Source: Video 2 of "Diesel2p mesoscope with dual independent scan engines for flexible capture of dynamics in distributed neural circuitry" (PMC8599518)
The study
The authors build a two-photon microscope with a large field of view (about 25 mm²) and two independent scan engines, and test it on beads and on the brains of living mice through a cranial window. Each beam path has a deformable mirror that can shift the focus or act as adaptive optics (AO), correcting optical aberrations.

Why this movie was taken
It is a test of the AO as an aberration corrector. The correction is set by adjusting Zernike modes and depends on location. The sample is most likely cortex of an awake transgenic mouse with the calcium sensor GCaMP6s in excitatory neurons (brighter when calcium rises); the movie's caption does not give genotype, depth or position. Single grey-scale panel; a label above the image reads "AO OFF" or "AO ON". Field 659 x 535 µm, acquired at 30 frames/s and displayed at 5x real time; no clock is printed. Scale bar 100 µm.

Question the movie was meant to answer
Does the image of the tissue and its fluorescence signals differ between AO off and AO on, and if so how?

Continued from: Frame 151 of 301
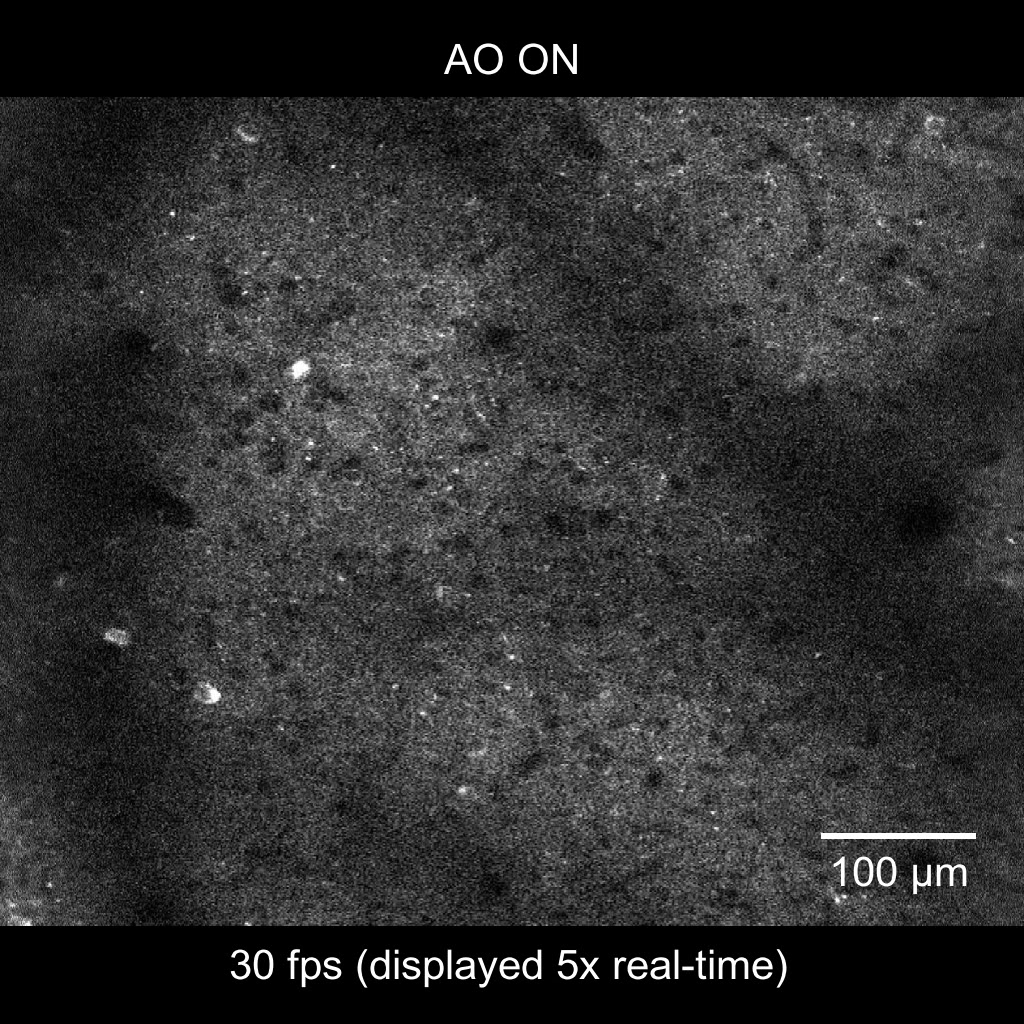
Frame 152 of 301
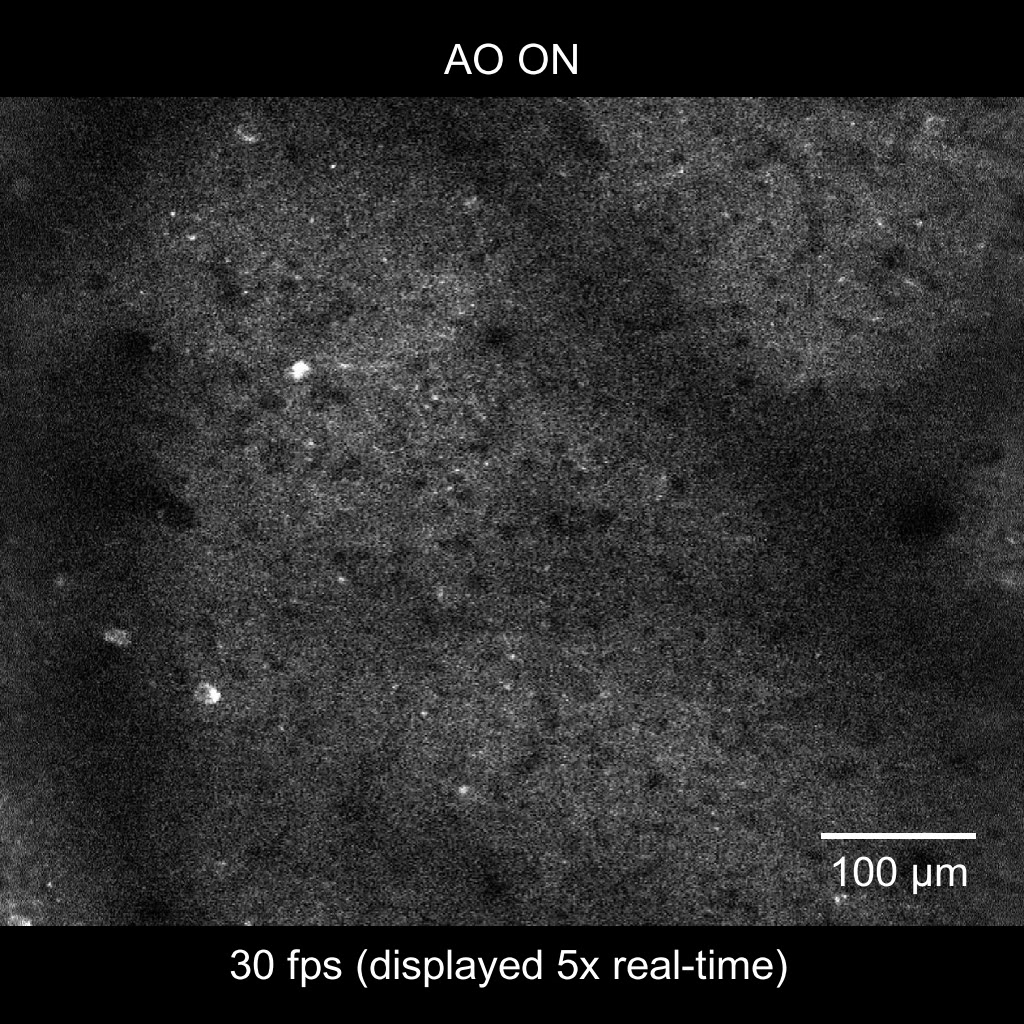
The neurons have probably not changed their firing much; their fine structure has become harder to resolve and the tissue dimmer. In about a sixth of a second, the neuropil haze loses about a twelfth of its signal, puncta dim or vanish across the central and upper-right neuropil, many dark gaps around resting somata or nuclei lose contrast, and the probable capillary in the upper-right patch nearly disappears. GCaMP6s decays too slowly for so many processes to lose calcium together this fast, and calcium decay would not fill in dark gaps.

This mirrors the sharpening at frame 80, so the correction is probably being removed before the label, still "AO ON", catches up. The focal plane may shift too: a faint process appears beside the bright left-central soma and a thin curve below it.

That soma and the lower-left ring remain bright, so strong somatic calcium signals survive better than fine detail, although display saturation would hide small losses. The soma in the vessel shadow drops by about a fifth in this one sample, after losing only a few per cent per sample before. Calcium decay alone would have continued at the earlier pace, so poorer focus or a plane shift probably takes most of it.

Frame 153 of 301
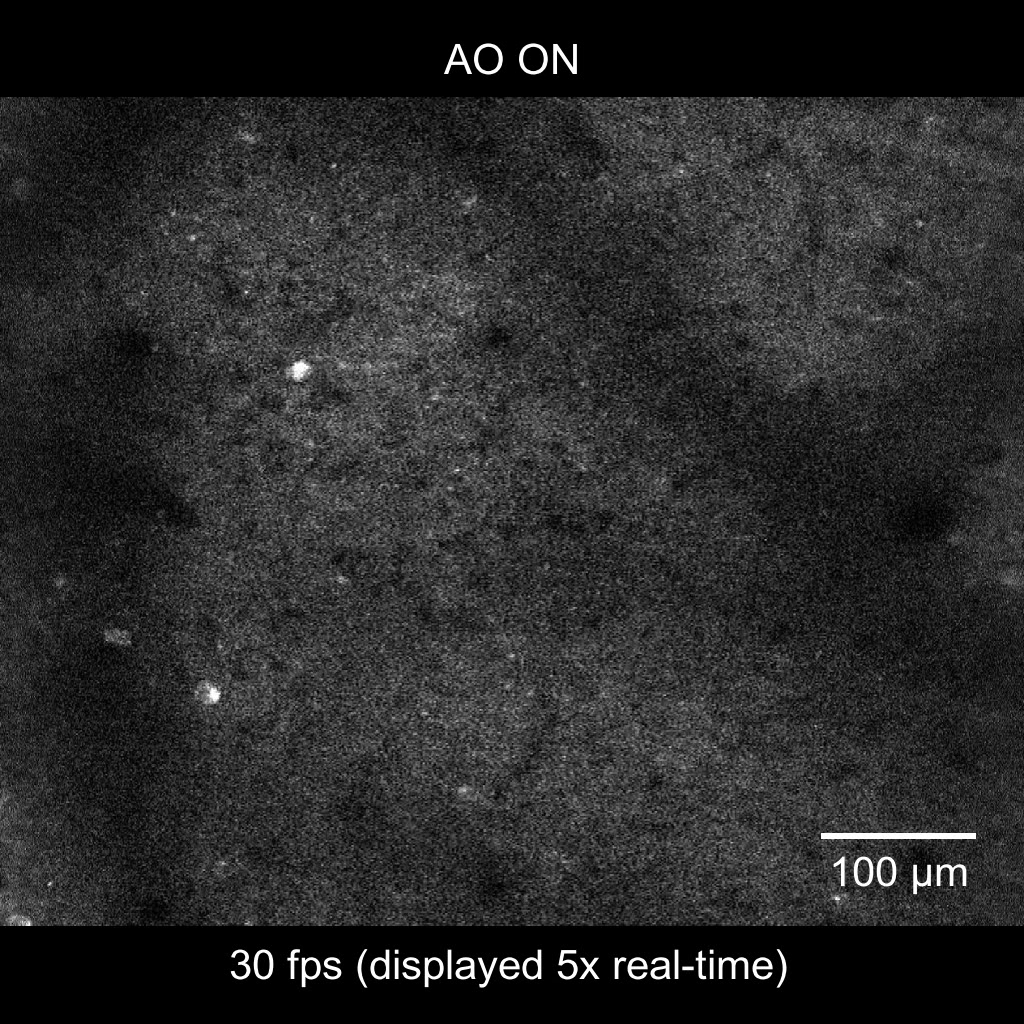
The cortical neurons probably keep much the same calcium levels, while the detail around them continues to blur. Over about a sixth of a second, the neuropil haze falls further, to about a sixth below its level at frame 151, many remaining puncta in the central neuropil fade and the small gaps around resting somata lose contrast. The lower-centre spot that tightened in place at frame 80 now spreads and dims in place, and a curved soma rim near the upper left becomes a diffuse patch. These paired reversals strengthen the case that the correction is being removed ahead of the label, still "AO ON".

The plane probably shifts too: the thin curve below the bright left-central soma vanishes, while a dark streak in the lower centre, perhaps a capillary, becomes easier to trace, which blurring alone would not explain.

The left-central soma and lower-left ring stay bright, so large, strongly active cells remain detectable. The soma in the vessel shadow loses another fifth of its signal, again much faster than before the switch, and the corner cell falls just as steeply. Dimmer somata therefore probably lose detectable signal with the correction, with calcium decay adding a smaller part.

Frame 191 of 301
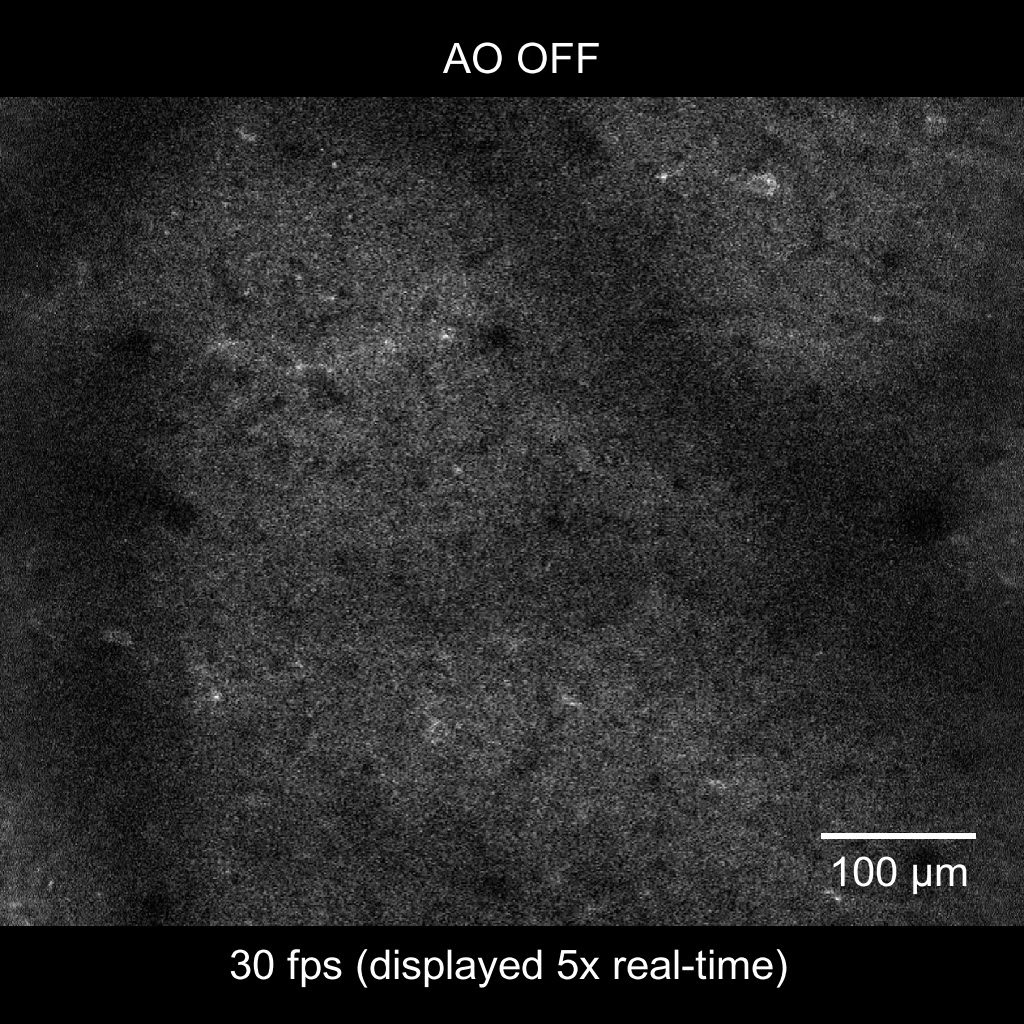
The cortical neurons keep firing in a shifting sequence, and the label, now "AO OFF", supports the reading that the correction was removed just before it changed. If playback is 30 frames/s, this spans about six seconds. The bright left-central soma decays over roughly two seconds, as expected once a burst stops. The soma in the vessel shadow dims, then brightens twice over about four seconds, the second time more strongly, and fades, so calcium as well as focus shapes its signal.

Two lower-centre cells about 30 µm apart light together; the upper one fades first, while the lower dims and flares again. Activity then appears in the upper-right patch, where the corner cell flares and fades and another soma stays bright with a visible rim.

A thin process lights where the left-central soma had been, with further bright segments alongside, probably dendritic or axonal calcium; its parent cell is uncertain. Strong signals, even in some fine processes, thus survive without AO, while surrounding puncta and small dark gaps stay less distinct.

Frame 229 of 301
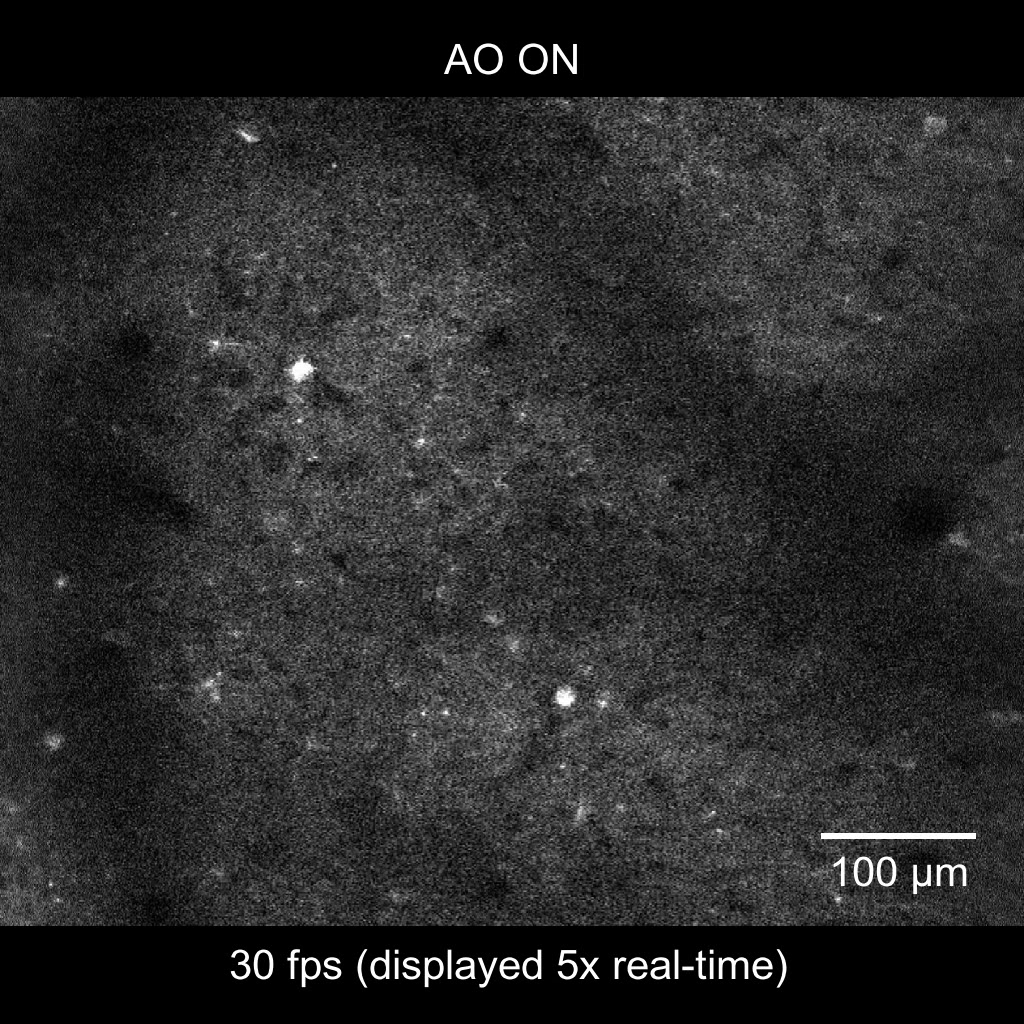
The cortical neurons pass through another near-silence and then fire a widespread bout, still without correction. If playback is 30 frames/s, the upper-right somata and left-central processes fade within a second. About a second later, the left-central soma, a process of several tens of micrometres beside it, the corner cell and lower-left cells are all bright, again suggesting shared input or arousal.

The process mostly fades within a second, but the left-central soma stays bright for about four seconds. It dims midway and recovers before the label changes, so repeated spiking probably renews its calcium. The lower-left soma glows for about two seconds, then fades; a lower-centre soma flares and decays, and a neighbour about 50 µm away lights later.

A smaller bout starts in the last half second: the left-central process and many puncta light again, and the corner cell and left-central soma rise. These rises begin while the neuropil is still blurred, so calcium rather than AO starts them. The label already reads "AO ON", yet the haze and the dark gaps have only just begun to change, so this time the label runs ahead of the image. That lower-centre neighbour was already active, so AO's share in its brightness is uncertain.

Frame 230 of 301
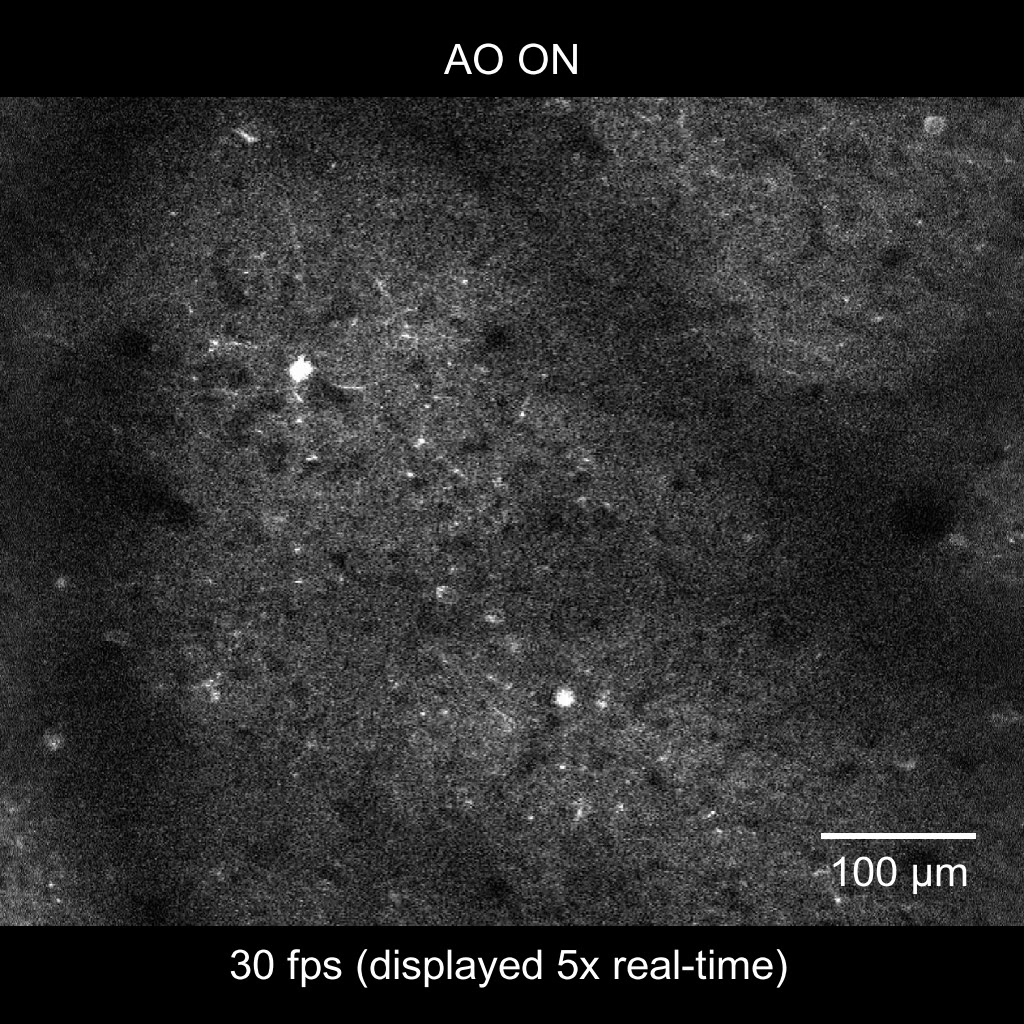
The cortical neurons are in the middle of a small bout while far more of their fine structure becomes resolvable, so two changes overlap. Within about a sixth of a second, puncta and short processes emerge together across the central neuropil, the haze gains about a tenth, and small dark gaps between them deepen. The gaps point to the correction, since calcium entry cannot darken them. The corner cell turns from a diffuse patch into a rim around a darker centre, as expected when less out-of-focus signal fills a sensor-free nucleus. A faint central soma also gains a rim, but it brightens by about a third, far more than the haze, so calcium is probably entering it too.

Most of this gain follows the "AO ON" label, so my earlier suggestion that the image changes ahead of the label does not hold for every switch.

Two thin processes beside the left-central soma become distinct, perhaps its dendrites, though the bout or a slight plane shift could also reveal them. That soma and the bright lower-centre one change little; probable display saturation would hide modest gains there.

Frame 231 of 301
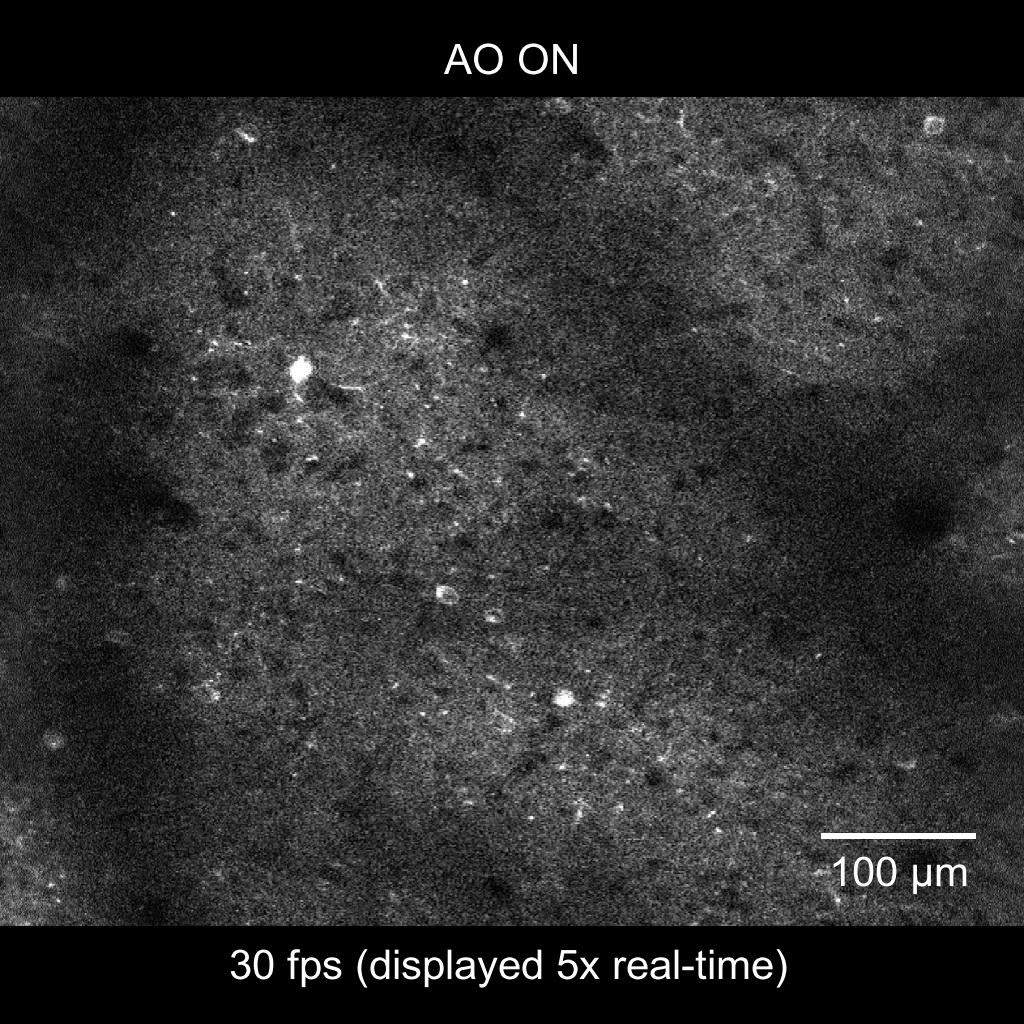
The cortical neurons continue their small bout while their cell bodies become better separated from the neuropil. The central soma that had just gained a rim is now a clear ring around a dark nucleus, and a smaller ring opens in its neighbour about 33 µm away. The central ring has roughly doubled in half a second, whereas the haze has gained about a quarter, so most of its rise is probably calcium entering, with the correction sharpening its outline. The corner cell and a soma in the left vessel shadow also look more ring-like. Dark gaps deepen throughout the central neuropil, as expected if less out-of-focus signal fills nuclei and unlabelled or resting cells.

The sharpening spans about three samples, as at the first switch, which fits blending of neighbouring samples around one abrupt change in the correction. A slight plane shift probably contributes: the process left of the bright left-central soma breaks into beads and a soft patch below the two rings fades, while a thin process emerges at the lower edge of the upper-right patch. The two brightest somata stay lit.

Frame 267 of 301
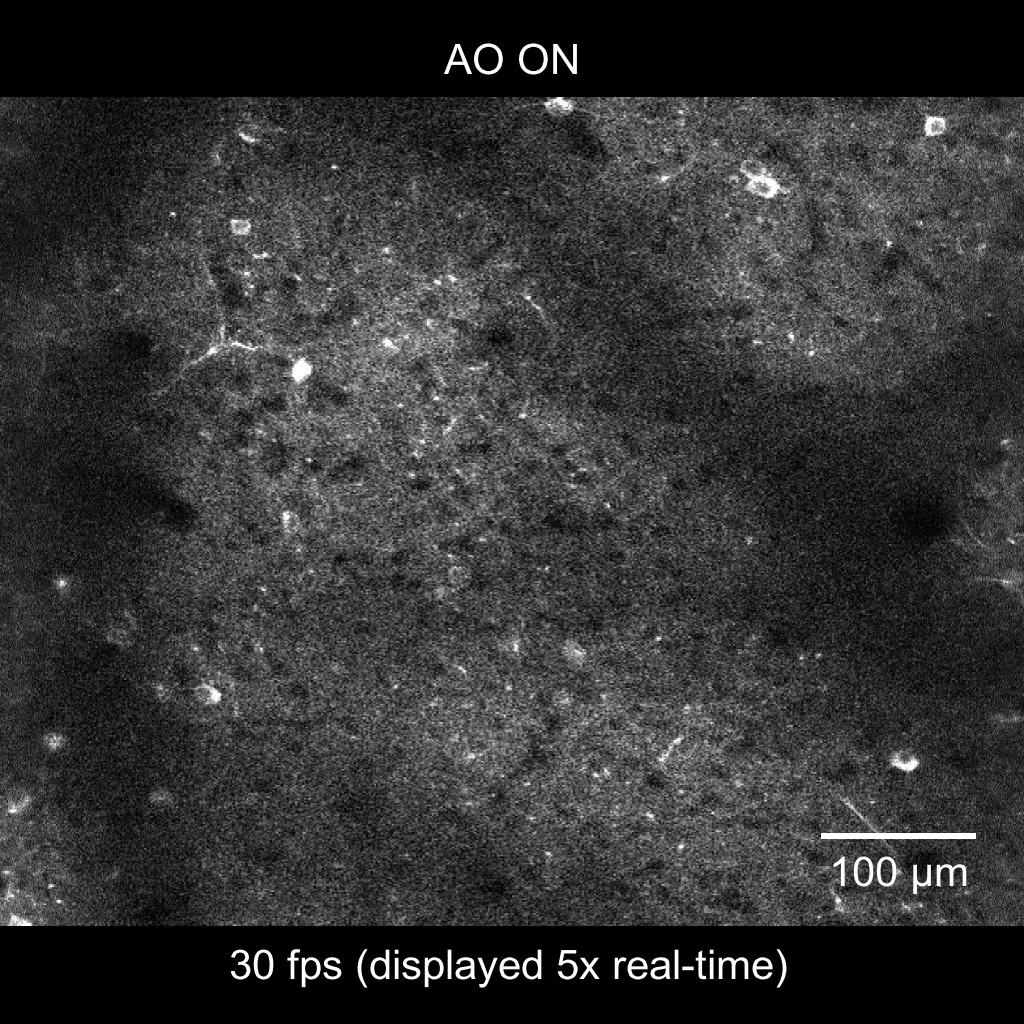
The cortical neurons go through another lull and then two recruitment waves about two and a half seconds apart (if playback is 30 frames/s), with the correction on throughout. The paired rings and the bright lower-centre soma fade over one to two seconds, as expected when spiking stops; because the correction has not changed, this also shows that much of the rings' earlier brightness was calcium. A single ring-shaped soma near the left-central cell then flashes and falls to about half within a second or so. The first wave lights somata in the upper left, upper-right patch and lower left. After a partial fade, the second brings in the corner cell, a soma at the top edge and a branched left-central process. Dark gaps hold their places, so shared input or arousal remains likelier than a focal shift.

The left-central soma never goes dark, dimming and then recovering, so it probably keeps spiking. The branched process relights just as that soma recovers, but the same process lit in the bout before frame 119 while the soma was dark. This weakens my suggestion that the nearby processes are its dendrites: in layer 5 cells, few dendritic calcium events lack a somatic one (PMC6974354). Most active somata show rims, repeating the earlier AO result.

